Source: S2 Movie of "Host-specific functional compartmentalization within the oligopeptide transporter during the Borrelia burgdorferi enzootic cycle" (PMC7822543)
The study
Borrelia burgdorferi, the Lyme disease spirochete, cannot make amino acids and imports peptides through an ABC transporter (Opp) that has five peptide-binding proteins, OppA1 to OppA5. The authors study strains with a transposon inserted in one oppA gene, in culture, in mice and in ticks.

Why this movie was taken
It is part of the basic in vitro description of the strains. According to its caption it shows the oppA2 transposon mutant (oppA2tn, parent strain B31 5A18 NP1); companion movies show other strains. The text places the motility observations in BSK-II culture medium. Single panel, label-free darkfield microscopy: there is no fluorescent marker, and bacteria and other light-scattering material appear bright on a dark background. No scale bar, clock, frame interval, magnification or temperature is given for the movie. The main text cites the movies for both the oppA1 and oppA2 mutants, so the strain is taken from the caption.

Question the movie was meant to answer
What do the shape and movement of individual oppA2tn spirochetes look like in culture?

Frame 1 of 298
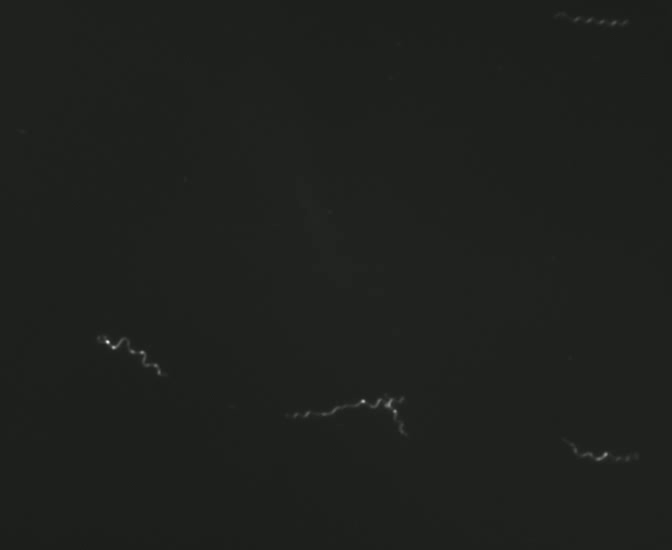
These are oppA2tn cells of Borrelia burgdorferi, long thin spirochetes whose shape and motility share one machine. In other work on this species, rotary motors near both poles drive bundles of flagella that lie in the periplasm, wrapped around the cell cylinder beneath the outer membrane. The stiff filaments bend the flexible cylinder into a flat wave, and their rotation sends that wave along the body. The cell runs when the two polar bundles rotate in opposite senses and flexes in place when they rotate in the same sense. The mutant lacks intact oppA2, one of five peptide-binding proteins feeding Opp, so the movie asks whether cells with the other four still build this body and swim.

Here the individual cells are thin and regularly waved, which argues that periplasmic flagella are assembled, since Borrelia lacking them are known to be rod-shaped. The cell at the upper edge shows evenly repeated short segments, probably its wave passing in and out of focus; the others are bent or less regular, perhaps caught flexing. The forked figure is probably two spirochetes crossing or entangled, though one sharply folded or dividing cell is possible. A single frame cannot show whether any of them is swimming.

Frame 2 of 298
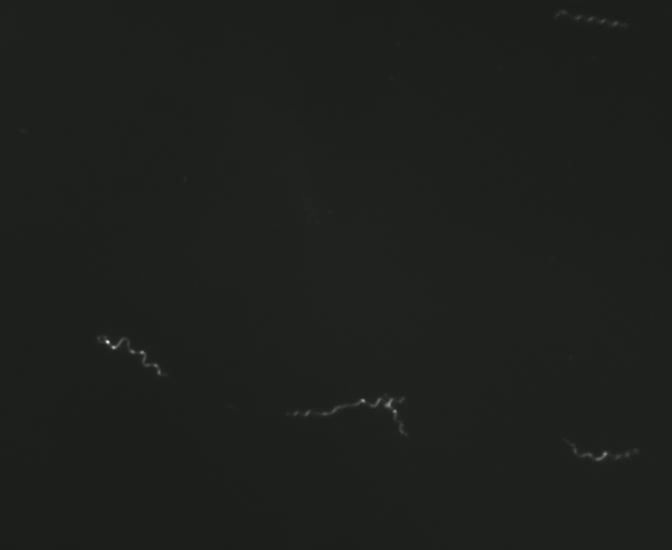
Over this single frame step, the spirochetes hold their places, and only some cell ends move. The cell at the upper edge keeps its wave spacing, but one end now shows a clearer hooked bend while the opposite tip dips slightly. The lower right cell's far end swings upward while its middle stays put, and the free end of the long arm of the forked figure shifts slightly. The left-hand cell is essentially unchanged, so the whole field is not simply drifting.

Movement concentrated at the ends could come from flagellar motors near the poles bending the cylinder, but Brownian wobble of a flexible cell, perhaps held to the glass at its middle, would look much the same over one frame. A wave travelling steadily along the body would separate these, and none can be traced yet. The lack of displacement says little about swimming, because the frame interval is unknown. The fork keeps its geometry and remains unresolved.

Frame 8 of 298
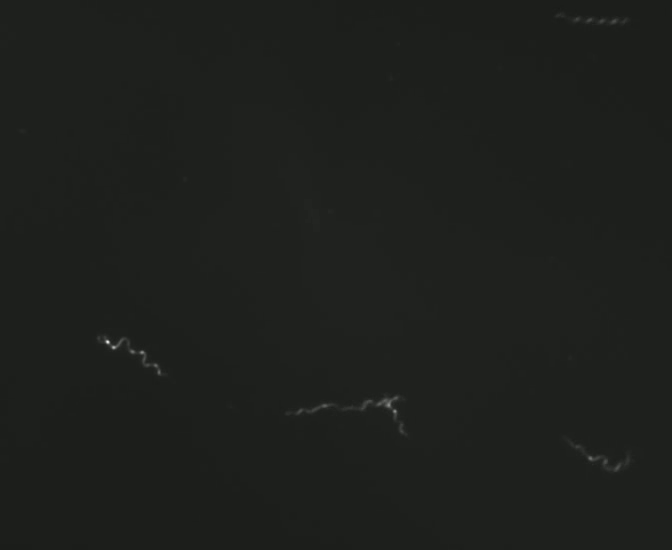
The lower right spirochete is bending its whole body in a sustained way, which favours active flexing over the Brownian wobble left open earlier. Its shallow arc deepens step by step into a hook, with the lowest point of the bend shifting toward the far end, which curls up while the opposite arm straightens. Its small waves persist within this larger bend. Flagellar bundles turning in the same sense could probably produce this, though thermal or fluid-driven bending is not excluded.

The long arm of the forked figure also reshapes, its bends re-forming at new positions between a nearly fixed tip and the junction, while the short arm barely changes. The upper cell tilts to a flatter orientation with its regular wave spacing kept, perhaps by passive rotation. The left-hand cell stays frozen, bend for bend, so it is probably stuck to the glass or has inactive motors. No cell has swum away: the mutant's movement so far is deformation without net travel.

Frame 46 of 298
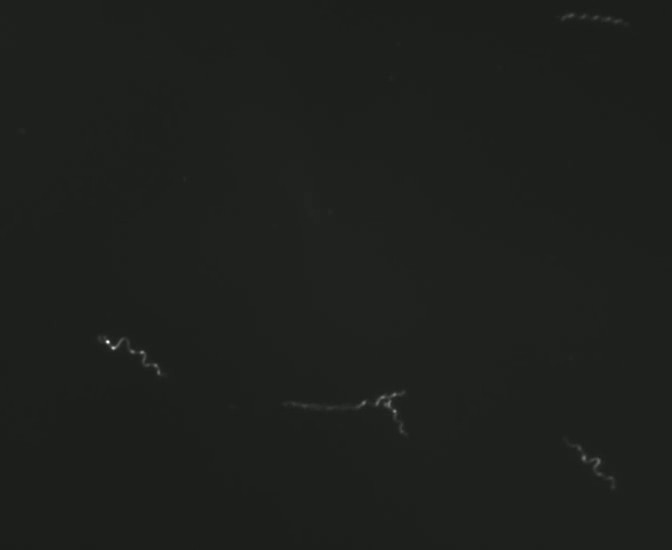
The lower right spirochete unbends: its hook opens early in this interval and the far end swings out and down, leaving a nearly straight axis that still carries sharp small waves. The opposite end hardly moves. A large bend that forms and then relaxes while the small waves persist fits flexing by the polar motors, though a tethered cell pushed by fluid could do something similar.

The forked figure's long arm stays waved for most of the interval, then its outer stretch becomes a smooth, faint, gently curved line, while waves remain near the junction. The waves are probably running or rotating too fast for the exposure, or the flat wave has turned edge-on; defocus could contribute. A third, short arm now stands clear beyond the junction, strengthening the case for two crossed or entangled cells.

The upper cell rocks and arches, keeping its wave spacing, and the left-hand cell remains frozen. No cell gains distance.

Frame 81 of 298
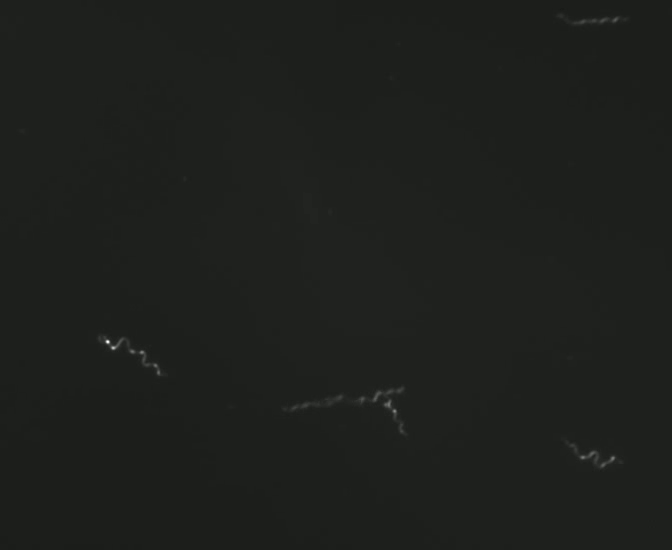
The lower right spirochete flexes a second time, in stages. Its deep waves first blur and its body straightens, with the far end lifting and then dropping back. Later, within a few frames, the far end draws inward and upward and rebuilds a hook like the earlier one, which then holds. The opposite end stays anchored. A bend that relaxes and quickly re-forms in the same sense favours repeated motor-driven flexing about a tether, although random swinging of a held cell remains possible.

The forked figure's long arm regains distinct waves along its outer stretch late in the interval, so the smooth look was a passing state, not lost shape. It now lines up with the upper short arm, while the lower arm has hardly moved. This suggests one long, active cell lying across a shorter, probably stuck one.

The upper cell reverses from an arch to a sag with a kink near one end, keeping its wave spacing. That is body bending, so passive rotation alone no longer explains its motion. The left-hand cell remains frozen, and no cell travels.

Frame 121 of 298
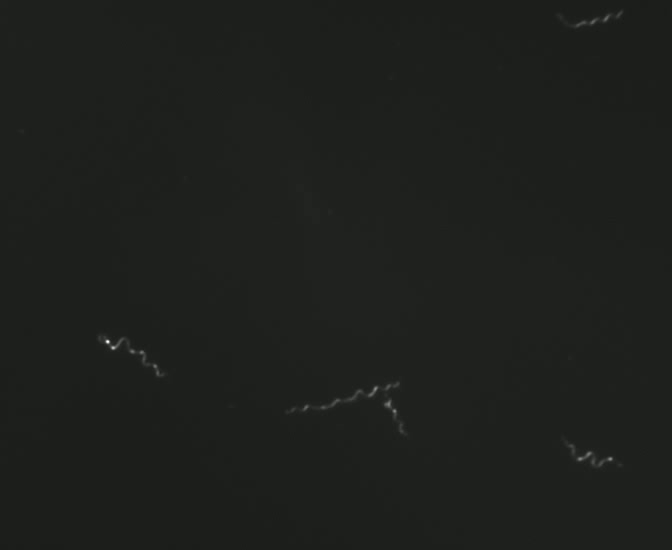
The long spirochete of the forked figure now flexes as one continuous body. Its middle first arches while the arm beyond the junction tips downward. The arch then flattens, that arm swings back up, and the cell ends nearly straight, with distinct waves from tip to tip. Because bending on one side of the junction is matched on the other while the lower arm stays fixed, this strengthens the reading of one active cell lying across a separate, probably stuck one. The changing bends fit polar motors driving the flagellar bundles, but no single wave can be followed from end to end, so a run is not shown. Both tips stay close to where they were.

The upper cell deepens its sag late in the interval as the end away from the kink lifts, with its wave spacing intact. The lower right cell keeps its hook and only reshapes its small waves slightly, so its flexing is intermittent. The left-hand cell remains frozen. The mutant therefore still shows shape-changing activity in some cells, without net travel.

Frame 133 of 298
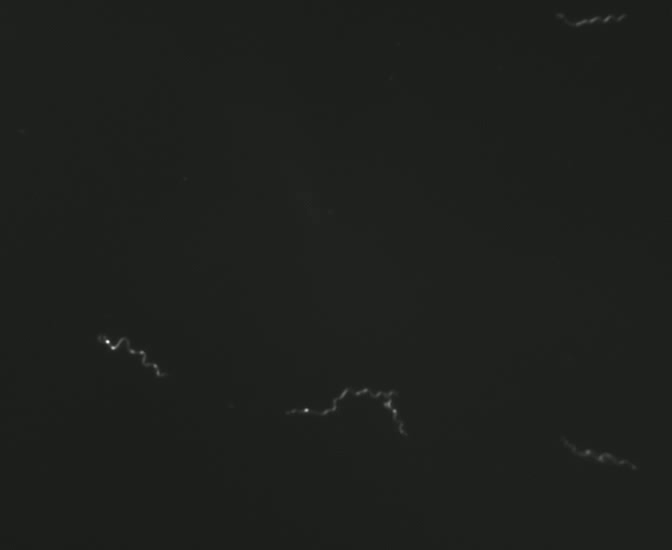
The long spirochete bends sharply within its body while both tips stay nearly in place. Almost straight at first, it forms a step-like kink midway along its long arm within a few frames. The kink then stays where it formed while the stretch toward the junction levels into a plateau and the tip beyond it dips. A fast bend that then holds is more like flexing than a run, in which waves should travel along the body. The two flagellar bundles may be working against each other, perhaps with part of the cell stuck to the glass. The lower arm again takes no part, as expected for a separate cell.

The lower right cell keeps its hook at first, then opens it late: the far end swings outward, the body lengthens end to end, and its waves look shallower and fainter, probably through unbending plus some rotation or defocus. This second release supports repeated bend-and-relax flexing about a held end. The upper cell flattens slightly, the left-hand cell remains frozen, and none travels.

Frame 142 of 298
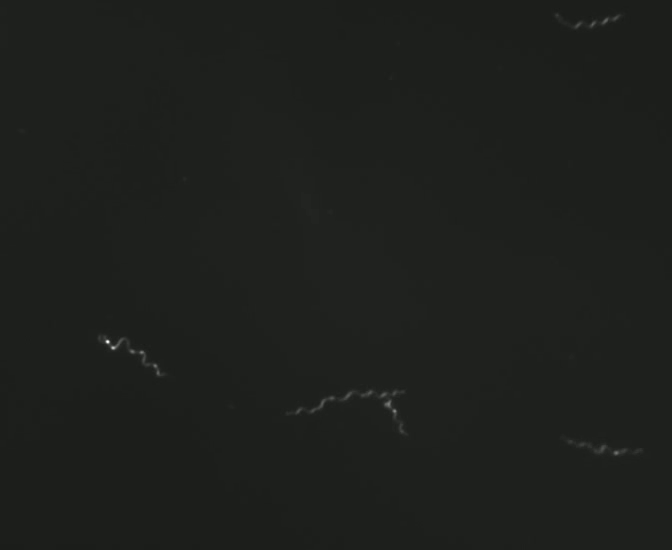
The long spirochete releases its kink and returns to an evenly waved, gently arched body, so the sharp bend was a temporary state and not fixed damage. The step first slopes out, its upper corner moving toward the junction, and is mostly gone a few frames later. The stretch near the junction briefly looks smooth before distinct waves reappear. The outer tip stays put while the other reaches slightly farther past the junction, as expected when a bent cell straightens. Fast release followed by a restored wave fits the flagellar bundles changing how they work against each other, though elastic recoil alone could flatten the kink. The long cell now lies clear of the lower arm's end, further supporting two separate cells that overlap or touch.

The lower right cell's far end swings upward about its held end, leaving a shallow sag, possibly the start of another hook. The upper cell sags slightly more, the left-hand cell stays frozen, and none swims away.

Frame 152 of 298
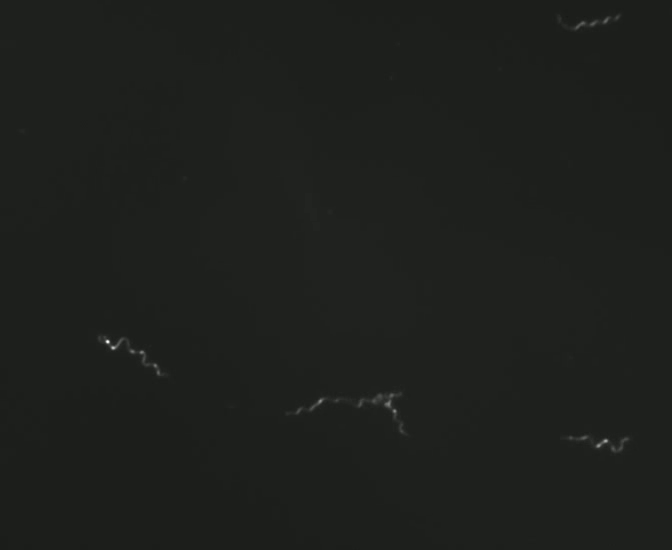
The long spirochete of the forked figure bends sharply again, so its kinking is recurrent. A corner forms within the long arm early in the interval, holds briefly, then shifts toward the outer tip as the stretch behind it flattens. That direction is opposite to the corner's shift during the last release, but one corner is not a travelling wave that could be followed along the body. Near the junction the waves finally look crowded and blurred, as if this segment were compressed or turning quickly, or simply overlapping the lower cell. Both tips barely move, as expected if the polar flagellar bundles work against each other or against an attachment.

The lower right cell quickly draws its far end inward, turning a shallow sag into deep bends, and then holds this shape. Its end-to-end length shortens, consistent with another flex, while rotation of its flat wave may exaggerate the bends. The upper cell's hooked end steepens slightly; the left-hand cell stays frozen. None travels.

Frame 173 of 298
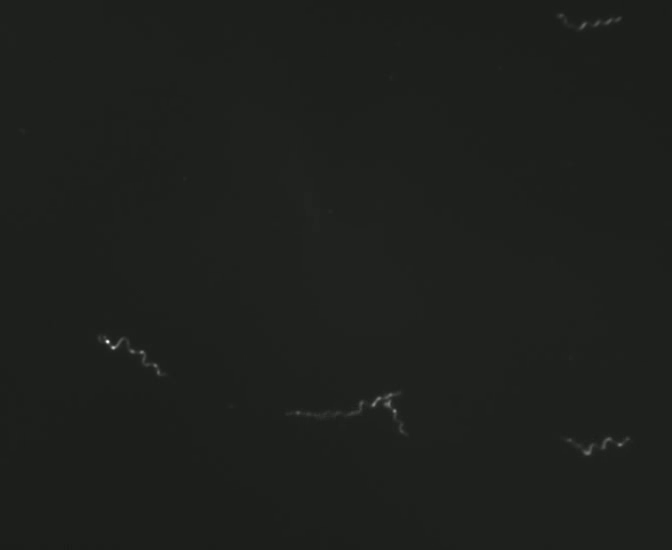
The long spirochete of the forked figure reverses its bend, and steps then pass along its body toward the junction. Its long arm is first arched; the arch collapses, and the outer half drops into a sag with a step rising toward the junction. That step moves one way, from mid-body to the junction, over about ten frames, while a second forms behind it before mid-body blurs. Successive steps moving in one direction are what a propagating wave would give, so this part of the body is probably driven by a turning flagellar bundle. The outer stretch finishes straight with shallow, faint waves, probably turning quickly or edge-on. The cell gains no distance, perhaps because the other bundle or an attachment resists. Its outer tip stays put, as does the lower arm.

The lower right cell holds its bends for most of the interval, then rapidly moves its deepest bend from near the far end to near the held end. Both tips keep nearly their places, so this is a rearrangement within the body, harder to explain by one free end swinging passively. The upper cell changes little, the left-hand cell remains frozen, and none travels.

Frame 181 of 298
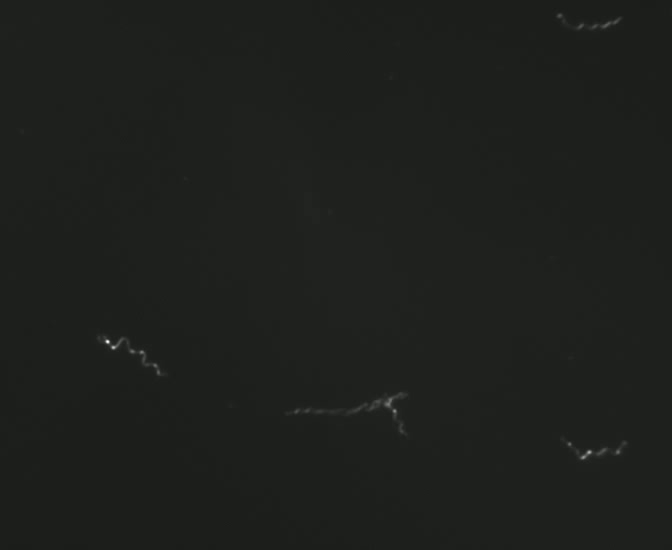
The lower right spirochete moves its main bend out and back within a few frames, which makes one passively swinging end less likely. The deepest bend sits near the held end at first, then appears near the far end, which turns steeply upward as the body shortens end to end. That shape holds briefly before the bend returns toward the held end and the cell lengthens again, finishing as a shallow bowl with both ends raised. This fits flagellar bundles at the two poles alternately dominating the shape of a cell that cannot advance. Two-way switching is a guess, since rotation of a bent cell could contribute.

The long spirochete's step beside the junction does not simply relax. Steps there appear to pass twice from the near tip toward the middle, opposite to the previous interval, before the site blurs into a gentle slope. The bundle on this side has probably changed its rotation, though such fast shifts are barely resolved. The outer stretch shows only fine, faint waves, and the cell reaches slightly farther past the lower arm. The upper cell's angular sag rounds out with its wave spacing intact. The lower arm and the left-hand cell remain still, and none travels.

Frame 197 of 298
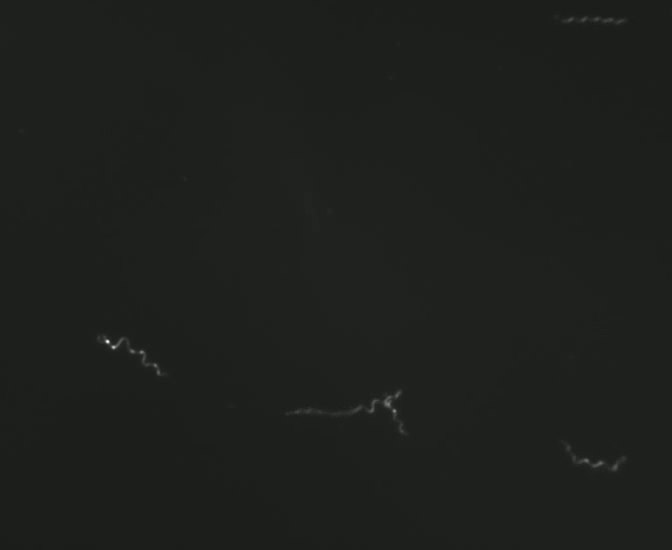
The upper spirochete unbends abruptly: it keeps its sag and raised end for most of the interval, then within the last few frames becomes nearly straight with evenly spaced waves. Its end-to-end length grows slightly, which favours true unbending over a bent cell simply turning edge-on, though the formerly raised end dims and has probably tilted out of focus. The large bend was therefore reversible, while the small wave, probably set by the periplasmic flagella, persists.

The long spirochete raises a corner just outside the junction, flattening it as the tip beyond dips. That tip then swings up and draws in slightly while a deep, tight wave holds near the junction and the outer stretch turns smooth, probably from fast rotation or an edge-on wave.

The lower right cell briefly extends, quickly bends again, then broadens into a sag with its lowest point nearer the far end. The lower arm and left-hand cell stay still, and none travels.

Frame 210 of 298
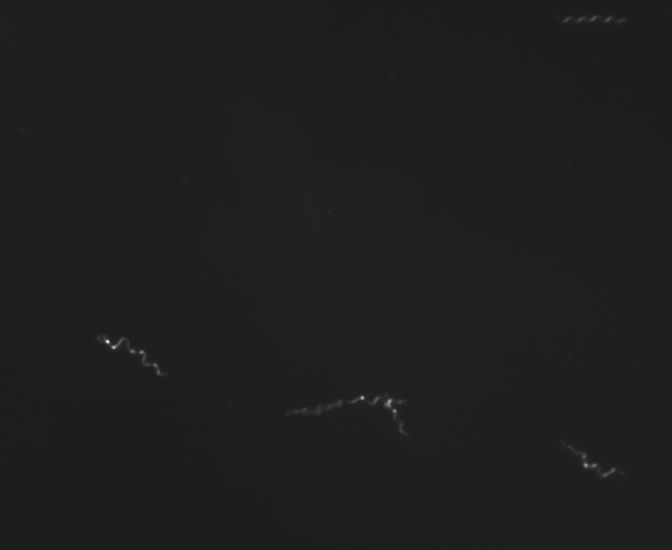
The long spirochete of the forked figure again reverses its bend, and this time the stages are clear. Its outer stretch regains distinct waves early, then the long arm sinks into a sag that sharpens into a corner. The corner moves toward the junction as a step and flattens, and the arm rises into a low arch while the tip beyond the junction swings down to level. The outer tip and lower arm hardly move. One corner shifting along the body could be part of a travelling wave, but its replacement by an opposite bend without advance fits flexing, probably with the two flagellar bundles opposing each other.

The lower right cell quickly opens its bowl as the far end drops, stays nearly straight with faint waves, then rebuilds deep bends in its far half. Its held end stays put, so this is another bend-and-relax cycle. The upper cell remains nearly straight and evenly waved, so its unbending has lasted. The left-hand cell is still frozen, and none travels.

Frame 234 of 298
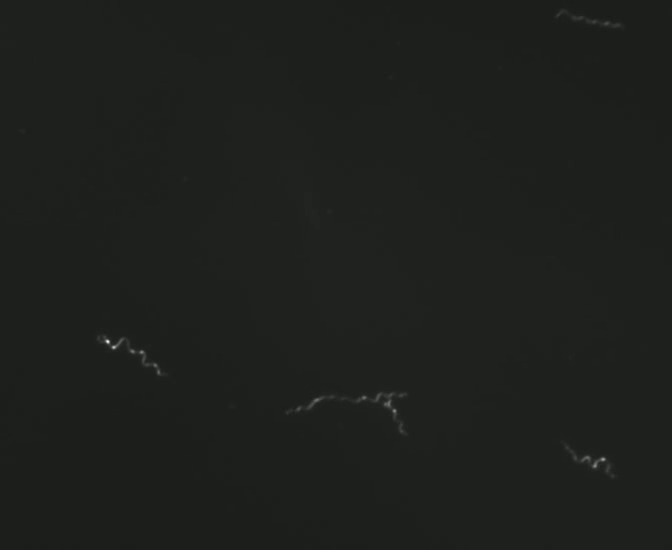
The lower right spirochete now bends in both senses about its held end, which is hard to explain as one elastic hook relaxing. It first straightens into an evenly waved line, then its far end turns steeply downward as the body shortens. It next extends outward again, and finally gathers deep bends in its far half, with the tip pointing down instead of curling up as before. The flagellar bundles are probably changing their balance repeatedly, though rotation of a bent body could also reverse the apparent sense.

The long spirochete straightens, and early in the interval the waves in its junction-side half travel toward the near tip while the outer waves stand almost still. A wave is therefore propagating in one half only, probably under the bundle at that end. The body then sags midway and within a few frames switches to a corner and plateau in its outer part. During the sag, its stretch near the junction again lifts off the lower arm, which stays still, as expected of two cells.

The upper cell raises one end gradually, then sharply into a hook late on, so its straight state was also temporary. The left-hand cell remains frozen, and none travels.

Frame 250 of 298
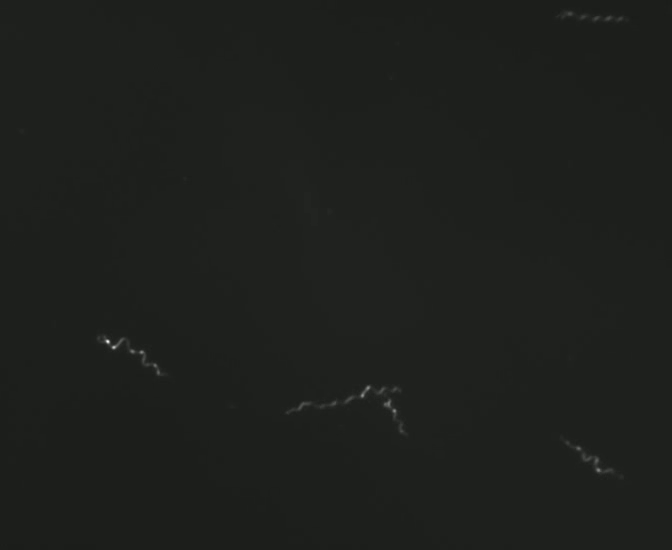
The lower right spirochete releases its deep bends early, then re-forms milder ones without regaining the compact shape. Its far end swings outward within a few frames, leaving a faint, extended body; a sag and then a small step near the far end follow, while the other end stays almost fixed. This is another release driven by the motors or by elastic recoil, followed by weaker flexing.

The long spirochete first loses its outer corner and becomes nearly straight. Wave crests in its junction-side half then move from the near tip toward the middle, opposite to the direction seen there before. A first crest passes within a few frames as the body arches, and a second follows, slows and stays as a sharp corner just outside the junction. Waves that travel either way at different times fit a flagellar bundle reversing its rotation, and they explain this kink as a slowed wave. The tip beyond draws in slightly and this part stands clear of the motionless lower arm, again supporting two cells.

The upper cell's hook relaxes quickly, then its body levels more slowly with its wave spacing intact. The left-hand cell remains frozen, and none swims.

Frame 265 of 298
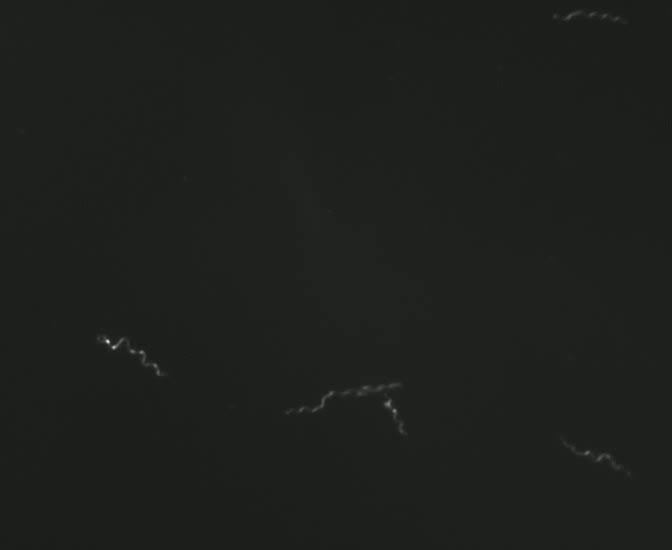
The long spirochete moves its sharpest bend from one half of its body to the other, and its two halves then behave differently. The corner outside the junction broadens and flattens within a few frames, leaving the cell almost straight with the tip beyond raised. A steep step then appears in the outer arm and holds. Meanwhile the stretch across the junction stays straight but blurs into a doubled outline, as if its waves move or rotate within one exposure. This stretch lies clear of the still lower arm, so overlap is an unlikely cause. Probably one flagellar bundle is turning fast while the outer half resists. Earlier the outer half was the smooth one while the junction-side waves stayed sharp, so the roles can swap. The cell is about one and a half times as long as the left-hand and fully extended lower right cells, so it may be nearing division, with each half driven by its own flagella.

The lower right cell opens its bends into a sag, then a straight, faint, blurred line, before distinct waves and a hump return late. Rapid wave motion probably explains the faint phase, though defocus could contribute. The upper cell raises one end again, then arches as that end drops, and has begun to shift sideways. The left-hand cell stays frozen, and none swims.

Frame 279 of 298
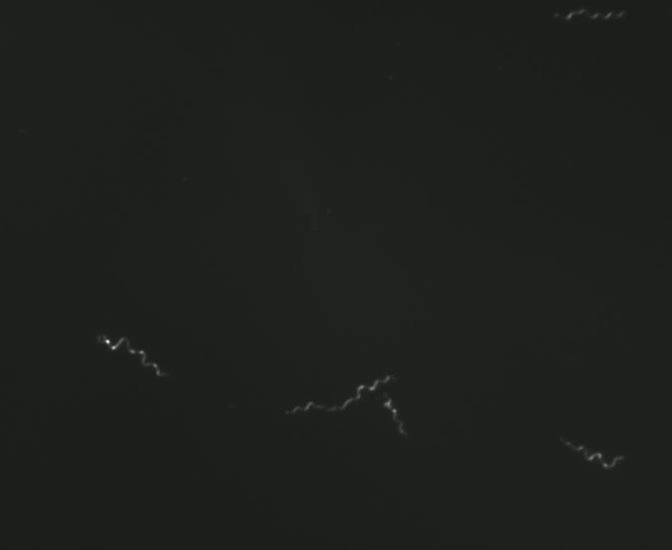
The long spirochete carries its bend progressively from the outer arm toward the junction while its outer tip stays put. The steep step slopes out first, a corner then appears nearer the junction, and finally the outer arm lies almost level while the other half climbs steeply away from the motionless lower cell. This ordered shift looks like a bend passing along the body rather than a kink releasing in place, though it is a single pass and moves the cell nowhere. The stretch that was blurred resolves into deep, distinct waves as its tip lifts and draws in slightly. Its wave shape was therefore intact, and slowing of a fast-turning flagellar bundle probably explains the change, although rotation of the flat wave could add to it.

The lower right cell quickly curls its far end up into a hook, then holds it, repeating its earlier flexing about the held end. The upper cell's arch flattens early as its dropped end rises, and a sharper local bend then builds near that end. This cell remains slightly displaced to its side. The left-hand cell remains frozen, and none swims.

